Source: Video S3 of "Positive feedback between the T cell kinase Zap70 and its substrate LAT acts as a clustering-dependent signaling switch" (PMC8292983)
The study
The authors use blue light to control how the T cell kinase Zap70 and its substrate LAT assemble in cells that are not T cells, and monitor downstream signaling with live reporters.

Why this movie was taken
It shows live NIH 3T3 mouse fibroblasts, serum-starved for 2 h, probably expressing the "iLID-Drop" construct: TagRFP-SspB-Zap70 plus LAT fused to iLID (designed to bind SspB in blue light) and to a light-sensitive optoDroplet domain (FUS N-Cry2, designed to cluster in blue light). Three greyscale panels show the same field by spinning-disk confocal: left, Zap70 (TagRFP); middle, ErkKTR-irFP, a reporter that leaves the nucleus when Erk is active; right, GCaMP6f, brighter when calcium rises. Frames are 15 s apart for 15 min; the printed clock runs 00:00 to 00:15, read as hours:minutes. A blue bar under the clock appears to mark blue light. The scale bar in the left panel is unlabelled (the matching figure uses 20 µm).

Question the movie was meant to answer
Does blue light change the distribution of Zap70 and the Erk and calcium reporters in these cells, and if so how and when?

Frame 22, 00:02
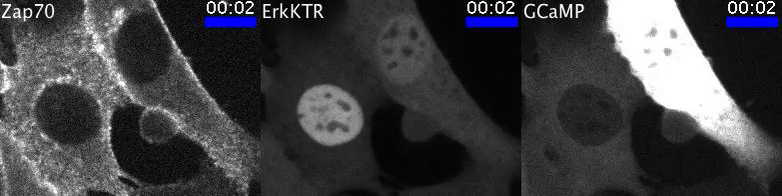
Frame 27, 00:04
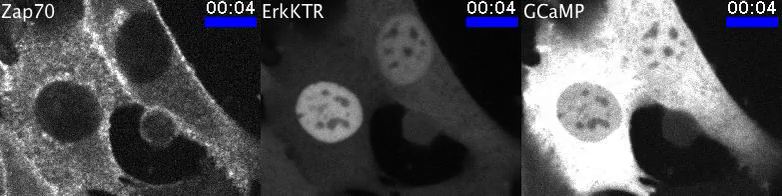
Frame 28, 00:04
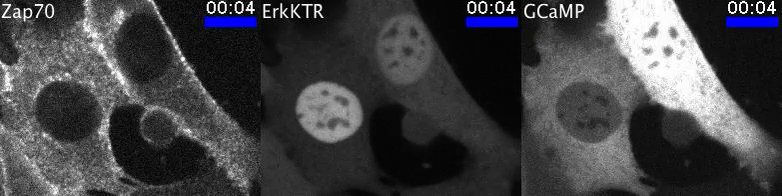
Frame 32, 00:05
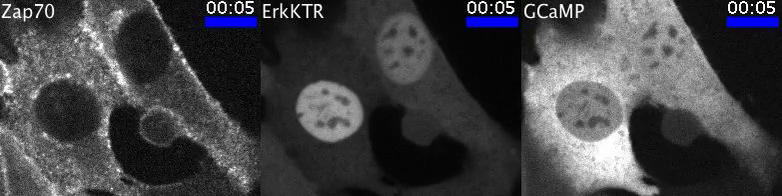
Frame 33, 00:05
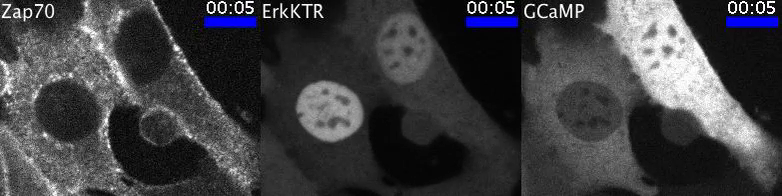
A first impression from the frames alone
Signalling output does not track visible Zap70 clusters in time or between cells. Frames: the upper cell fires calcium at about 00:02 while its edge Zap70 is still a smooth line; beads appear only around 00:05. The lower-left cell stays less beaded than its neighbour, yet ends with the deeper nuclear loss of ErkKTR. Established: Cry2 assemblies can be smaller than the diffraction limit. Inference: small, unresolved LAT-Zap70 assemblies, or proximity above a density threshold, may be the active species, and large beads may be a late product or a store. Visible condensation could mainly reshape or prolong output. Expression differences and two-cell sampling limit this.

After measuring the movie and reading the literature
Calcium fires before one edge visibly beads
In one of two light-stimulated fibroblasts, the first calcium burst clearly came about two minutes before bright Zap70 beads could be measured on its free edge, but Erk responded after the beads in both cells and the supposedly less beaded neighbour had nearly as many on its comparable edge.

The tests that would settle this, ventral or single-molecule imaging and repeats in other wild-type iLID-Drop cells with reporters, cannot be run on these movies. A clear lag between calcium and beads is present on one of three edges measured, in one of two cells.

Blue light draws Zap70 onto LAT at the membrane and is meant to cluster LAT there. The movie opens with one repeated dark image, so frame 22 is 2:45. The upper cell's calcium reporter leaps at frame 22, while its free edge is still a smooth line. Beads then sharpen and persist as streaks. Edge granularity stays at baseline through frame 24, passes threshold at frames 30-31 and nearly triples later. A test with added beads shows that half-contrast beads would have been caught and 30% beads missed. So calcium preceded obvious beads there; it is not shown to precede assembly.

Other measurements pull the other way. The same cell's process edge becomes granular one frame after calcium. The neighbour's free edge crosses threshold four frames after its calcium but was already rising before it. Puncta appear within 5-35 seconds in Videos S1 and S2. Erk export follows beads in both cells, at about 5:45 and 6:15. The neighbour is not clearly less beaded: late granularity on its free edge is 0.19 against 0.22-0.23, though its beads are weaker and another of its borders shows little beading. Its deeper Erk change starts from a very different ratio.

Two scored iLID-Only cells are silent and most of their edges stay smooth. With constitutively active Zap70 K362E, three of three scored cells export the Erk reporter and two of three fire calcium; the edges measured are near-smooth, but the strongest calcium responder's edge was judged only by eye. The authors report this bypass. Fig S3C shows clusters without light-induced Zap70 phosphorylation, evidence against signalling making the clusters. Population curves already contain a lag, clustering climbing to about 12 min and calcium peaking at 5-6 min, though I did not find it discussed.

LAT assemblies that start from one or two molecules are known in T cells. What is new is only the timing on one fibroblast edge. Small early assemblies are the likeliest cause but untested, and clusters in another plane remain a serious rival. This is a modest caution about reading cluster timing from one confocal edge; it does not show that signalling and visible clusters are uncoupled.

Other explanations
1. Visible clusters in another plane came first: about 30%. For: ventral-plane images show early clusters; the process edge becomes granular early. Against: nothing measured. Cannot be tested in this movie.

2. Signalling enlarges the beads (calcium, or phospho-LAT crosslinking): about 10%. For: the order on the upper edge. Against: kinase-dead and LAT-FFF lines, with no light-induced Zap70 phosphorylation, reach CV about 1.25 and 1.65, wild type about 1.3 (Fig S3C). That is a 15-min endpoint in the membrane plane, not edge-bead timing.

3. Imaging artefact or a calcium spike unrelated to light: about 10%. Against artefact: beads persist between frames (correlation about 0.7-0.9), and late S4 contact and bottom edges stay at 0.045 and 0.083, S5 edges at 0.05-0.07. S4 left reaches 0.093, and S4 right failed tracking. Against unrelated spikes: 2 of 2 scored S4 cells are flat and Fig 2B iLID-Only is flat. One dark frame cannot exclude either for a single spike.

4. Dimer proximity is enough. Seen with constitutively active K362E only; wild-type iLID-Only cells are silent, which argues against it for this construct.

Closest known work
Nearest opened: PMC12071625. Single-molecule imaging in T cells shows LAT assemblies starting from one or two molecules and growing stepwise, suggested to aid signal propagation. Same: LAT assembly begins below visible size. Different: TCR-driven, no optogenetic condensate. What is left as new is only the timing on one edge of one fibroblast.

PMC8292983 (source, opened): same system; clustering and reporters plotted separately.

PMC7279048 (opened, a check, but only references were returned; abstract): light-clustered zeta-chain triggers Zap70, PLCγ, ERK and calcium. Whether it compares cluster and calcium timing was not established.

Abstract only: PMC9718779 (LAT condensates form abruptly after a delay; size not correlated with binding dwell time); PMC6336795 (stepwise, calcium-dependent microcluster assembly); PMC13643308 (LAT condensation gates PLCγ1); PMC11627551 (DVL2 oligomers underlie condensates).

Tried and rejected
- Area granularity: gradual in the process and upper cytosol, flat in lower-left regions, and non-zero in nuclei when normalised; not used for onset.
- Lower-left diagonal edge: little beading (0.05-0.14 throughout). This favours the first reader's "less beaded" claim, but the line borders another cell, so it is not a matched free edge.
- Lower-left cytosol line: no onset.
- S4 right edge: tracking failed, discarded.
- S5: edges measured do not include the right or top scored cells, so the cell with the strongest calcium was judged only by eye.
- S1 right panel: crossed threshold by about 15 s, but puncta dominate and display is rescaled; used only as evidence that clusters can be early.
- Bead load against Erk depth: two cells with very different starting ratios cannot support a correlation.

